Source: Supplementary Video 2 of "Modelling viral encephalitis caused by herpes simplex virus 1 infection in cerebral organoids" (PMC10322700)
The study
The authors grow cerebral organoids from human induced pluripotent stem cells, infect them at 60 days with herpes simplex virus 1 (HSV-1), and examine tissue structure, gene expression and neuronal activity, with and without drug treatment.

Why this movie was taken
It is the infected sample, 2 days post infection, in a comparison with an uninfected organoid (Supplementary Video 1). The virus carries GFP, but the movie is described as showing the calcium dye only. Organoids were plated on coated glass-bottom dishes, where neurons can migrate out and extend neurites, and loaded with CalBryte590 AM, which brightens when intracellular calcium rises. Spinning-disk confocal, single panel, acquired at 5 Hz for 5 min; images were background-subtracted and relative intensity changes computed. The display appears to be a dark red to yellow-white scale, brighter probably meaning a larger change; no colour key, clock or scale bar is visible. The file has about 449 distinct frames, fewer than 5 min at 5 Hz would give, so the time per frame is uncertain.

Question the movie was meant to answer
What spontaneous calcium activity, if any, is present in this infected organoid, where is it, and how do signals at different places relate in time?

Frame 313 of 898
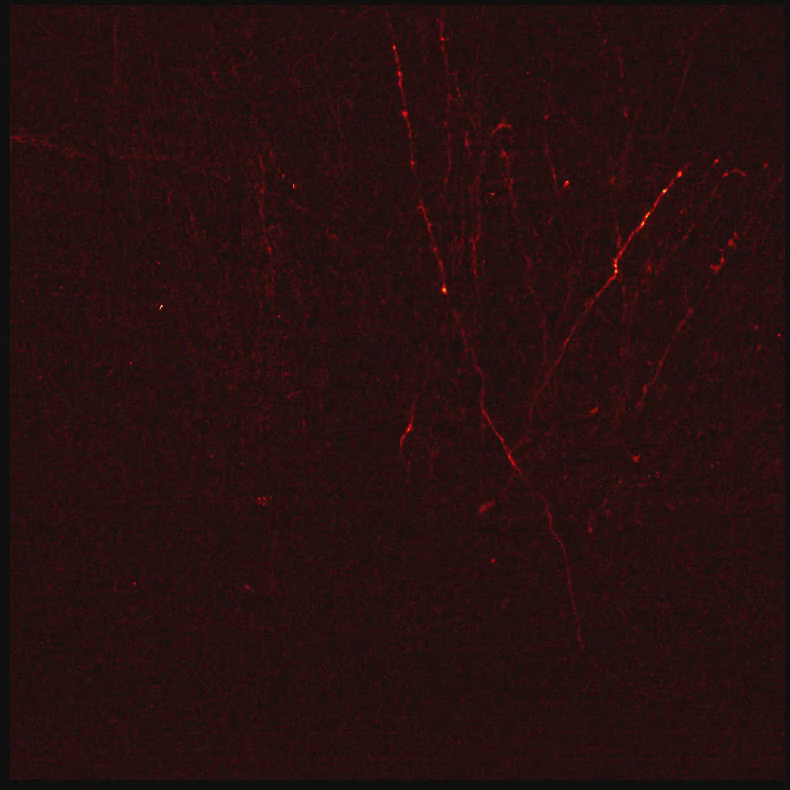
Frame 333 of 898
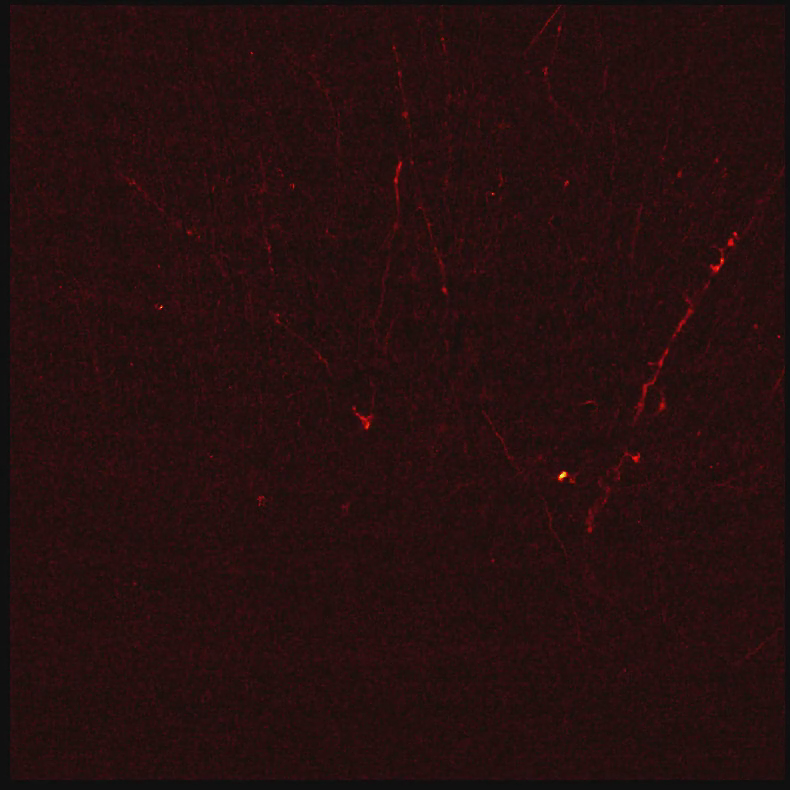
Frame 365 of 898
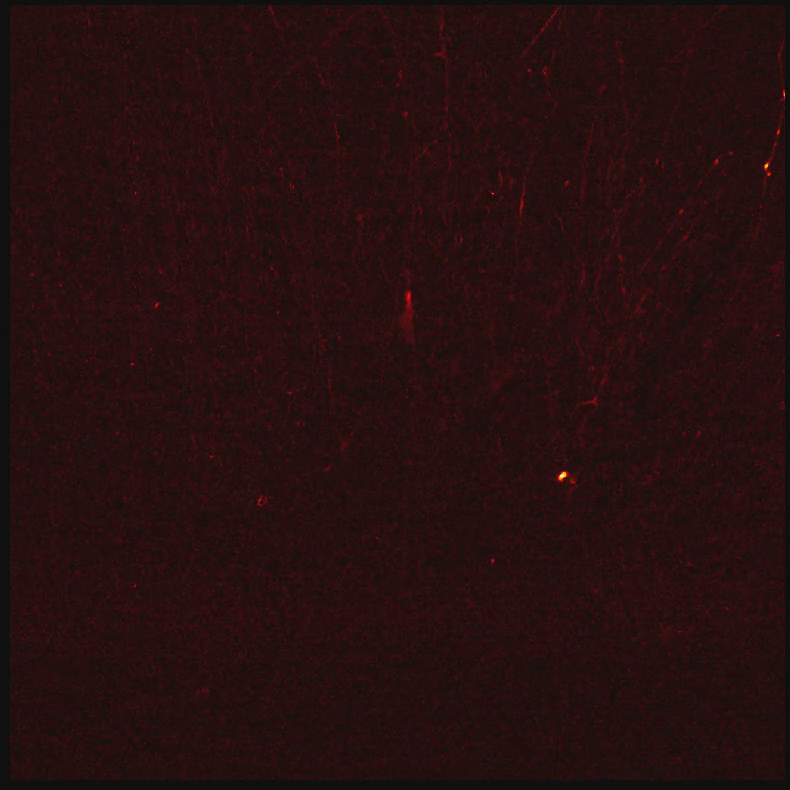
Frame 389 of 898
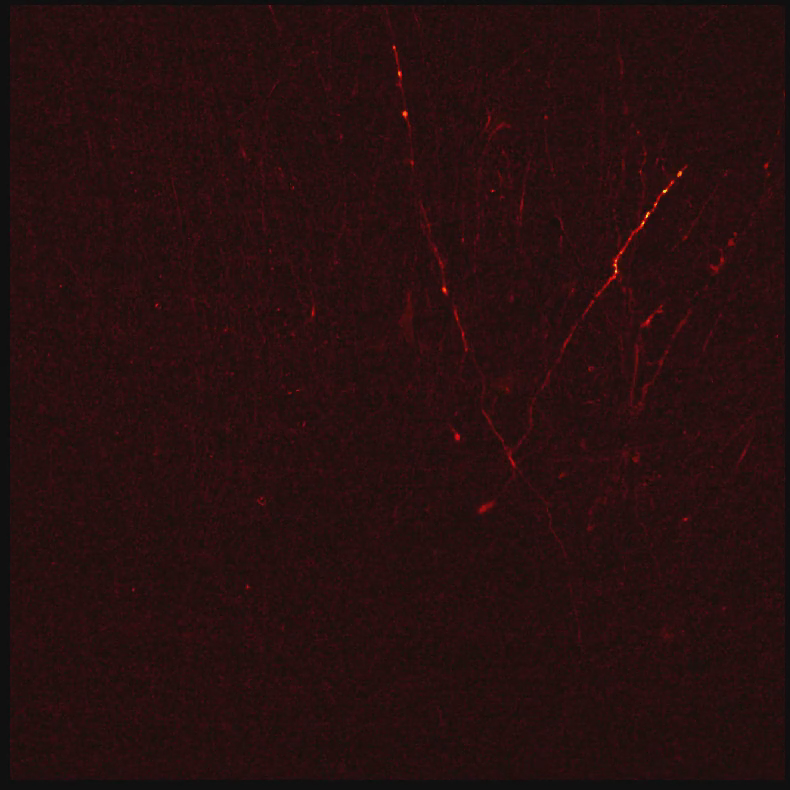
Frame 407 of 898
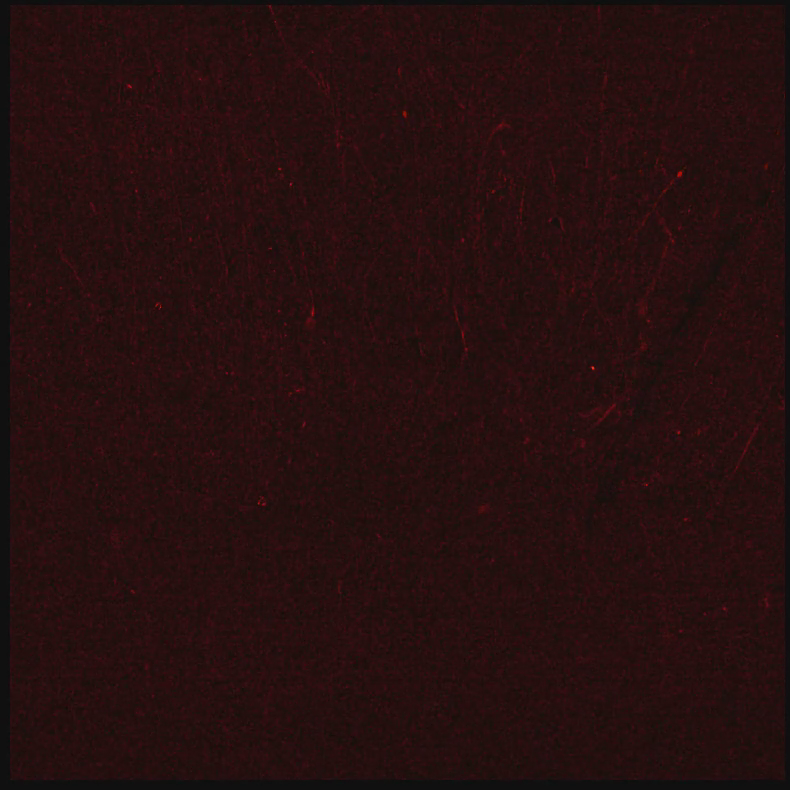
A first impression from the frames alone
Three separate axons drop in calcium signal at about the same distance across the outgrowth. Frames show the straight neurite losing signal beyond its swelling (455, 461, 685, 797). The beaded neurite's lowest and most persistent varicosity sits at almost the same level across the field (455, 825, 857), and the oblique neurite is brightest down to a kink only slightly nearer the margin the neurites come from (313, 389). Beyond this line all three look thinner, smoother and dimmer. The notes treat the straight neurite's step as private to that axon. A shared line instead suggests (inference) a common boundary: axons leaving a glial or cell-dense layer for bare coated glass, a developmental proximal-to-distal change in channel density, or a tilt of the neurites out of the confocal plane.

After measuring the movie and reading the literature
No shared dimming line across nerve fibres
Two of the three named nerve fibres dim for good at about the same height in the picture, but the third recovers, and across eight fibres (five dimmer, three brighter below the line) no common boundary can be shown; the paper's figure also places the organoid on the dim side, opposite to what was assumed.

What cannot be settled comes first. The cause of the drops needs raw fluorescence, a z-stack and structural markers, none of which exist here, and the one indirect test that I could run was weak.

The first reader proposed that three axons lose calcium signal at one distance across the outgrowth, where they pass onto bare glass. A lasting drop is there in two of the three. The straight neurite falls in two steps, at y=311 and 359, to about a fifth; the oblique one falls to about a third at y=297; each does so in five of five events measured. The beaded neurite only dips at y=299, recovers by y=409 and runs on to y about 640, with a deeper hole above the line. Widths do not change at the steps, so 'thinner' is not supported.

Over eight traced neurites, five are dimmer and three brighter below the line. Eleven of 25 downward steps fall in y 290-380, where 7.6 are expected (P=0.09); with a free choice of window P=0.41. The three named neurites do have steps within 14 pixels (P=0.05), but they were chosen for that. A shared line is therefore not shown, though eight neurites cannot exclude a weak trend.

The direction is also wrong. Fig. 2d shows this field with the virus-expressing organoid at the bottom, its front near y 370 (registered by eye), and cell-body-like spots lie at the lower ends of three activity patterns. The dim side leads into the organoid.

I first favoured dilution of relative change by bright resting dye. Pixel noise, a rough proxy for brightness, falls near the line on most neurites. In quiet frames amplitude followed flank noise in the named three (rho 0.33-0.46), but less after removing the trend with y (0.25-0.38). It was negative in two other neurites and reversed in a third after that control. The noise change is too small for the drops, the frame-475 neurite brightens where noise is low, and straight and oblique stay dim where noise recovers. Dilution may add local dips; it is not shown to be the cause.

In the two neurites tested, signals on both sides rise together at fixed gain, with no sign of conduction failure at 5 Hz. Uneven calcium along one axon is already known in other preparations (PMC6664352, PMC3457933). Video 1 shows no common line, but its crowded field is a weak control.

The most likely reading is separate fixed profiles of mixed cause, partly aligned by chance. What remains is a description of two drops in one field, of low interest.

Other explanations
(a) Imaging effect at the margin (dilution of relative change by bright resting dye, or neurites leaving focus): about 25% as the main cause. For: flank noise, a rough inverse proxy of resting brightness (two dark-noise spots matched by eye to bright cells in Fig. 2d), is lower at y300-410 on 6 of 8 neurites by at least 0.1 in quiet frames. Against: with active frames included amplitude tracked flank noise at P<0.05 in 4 of 8 and negatively in 2 of 8. In quiet frames, so that activity cannot leak into the noise, the 4-9 px flank rho was 0.46, 0.33, 0.44 (straight, beaded, oblique), 0.62 (V-right), 0.25, 0.36 (right chain, V-left), -0.50 (far left), -0.11 (frame-475); controlling for y left 0.38, 0.25, 0.30 for the named three, reversed V-right (-0.22) and brought far left to -0.03. At 9-12 px it was about 0.1 for straight and beaded. Noise changes by about 5-10% against 3-5 fold drops; frame-475 has low noise yet is brighter; far left drops without a noise change; straight and oblique stay dim where noise recovers; widths do not broaden. Bins along a neurite are not independent.
(b) A biological boundary near the infected, cell-dense margin: about 8%. Three of eight neurites are brighter across it; no marker.
(c) Axons leaving a dense layer for bare glass below the line, as first written: under 3%; Fig. 2d puts the organoid below.
(d) Conduction failure: under 3%; both sides rise together, though 5 Hz cannot show propagation.

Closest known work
PMC10322700 (opened): same field and the position of the edge in Fig. 2d; no amplitude-versus-position analysis.
PMC6664352 (opened), nearest in kind: review stating more than tenfold variation of calcium transients among boutons of one neuron, not depending on distance from the soma. Same: uneven signal along one axon. Differs: other preparations, boutons rather than long shafts, no tissue edge.
PMC3457933 (opened): calcium influx varies among boutons of one axon in cultured hippocampal neurons; same distinction.
PMC5823956 (opened): out-of-focus fluorescence contaminates ROI signals; relevant to the imaging rival, in two-photon somata.
PMC4889576 (opened): activity-dependent calcium in axon shafts; no step in passages read.
Left as new: only the description of two lasting drops in this one field. Searches found no shared calcium step in organoid outgrowth.

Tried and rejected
Saturation or repeated frames as cause: rejected. Defocus alone: not supported by constant widths. Dilution as the main cause: my first reading, weakened by the quiet-frame and y-controlled test and too small in size. Conduction failure: not supported. Common band: P=0.09, 0.41 with free window; recoveries in y380-450 5 of 14, P=0.01, but 0.89 with free window. An early oblique path jumped onto the straight neurite and was retraced. The oblique slope in a check uses the part of the first path before the jump. Checks failed.

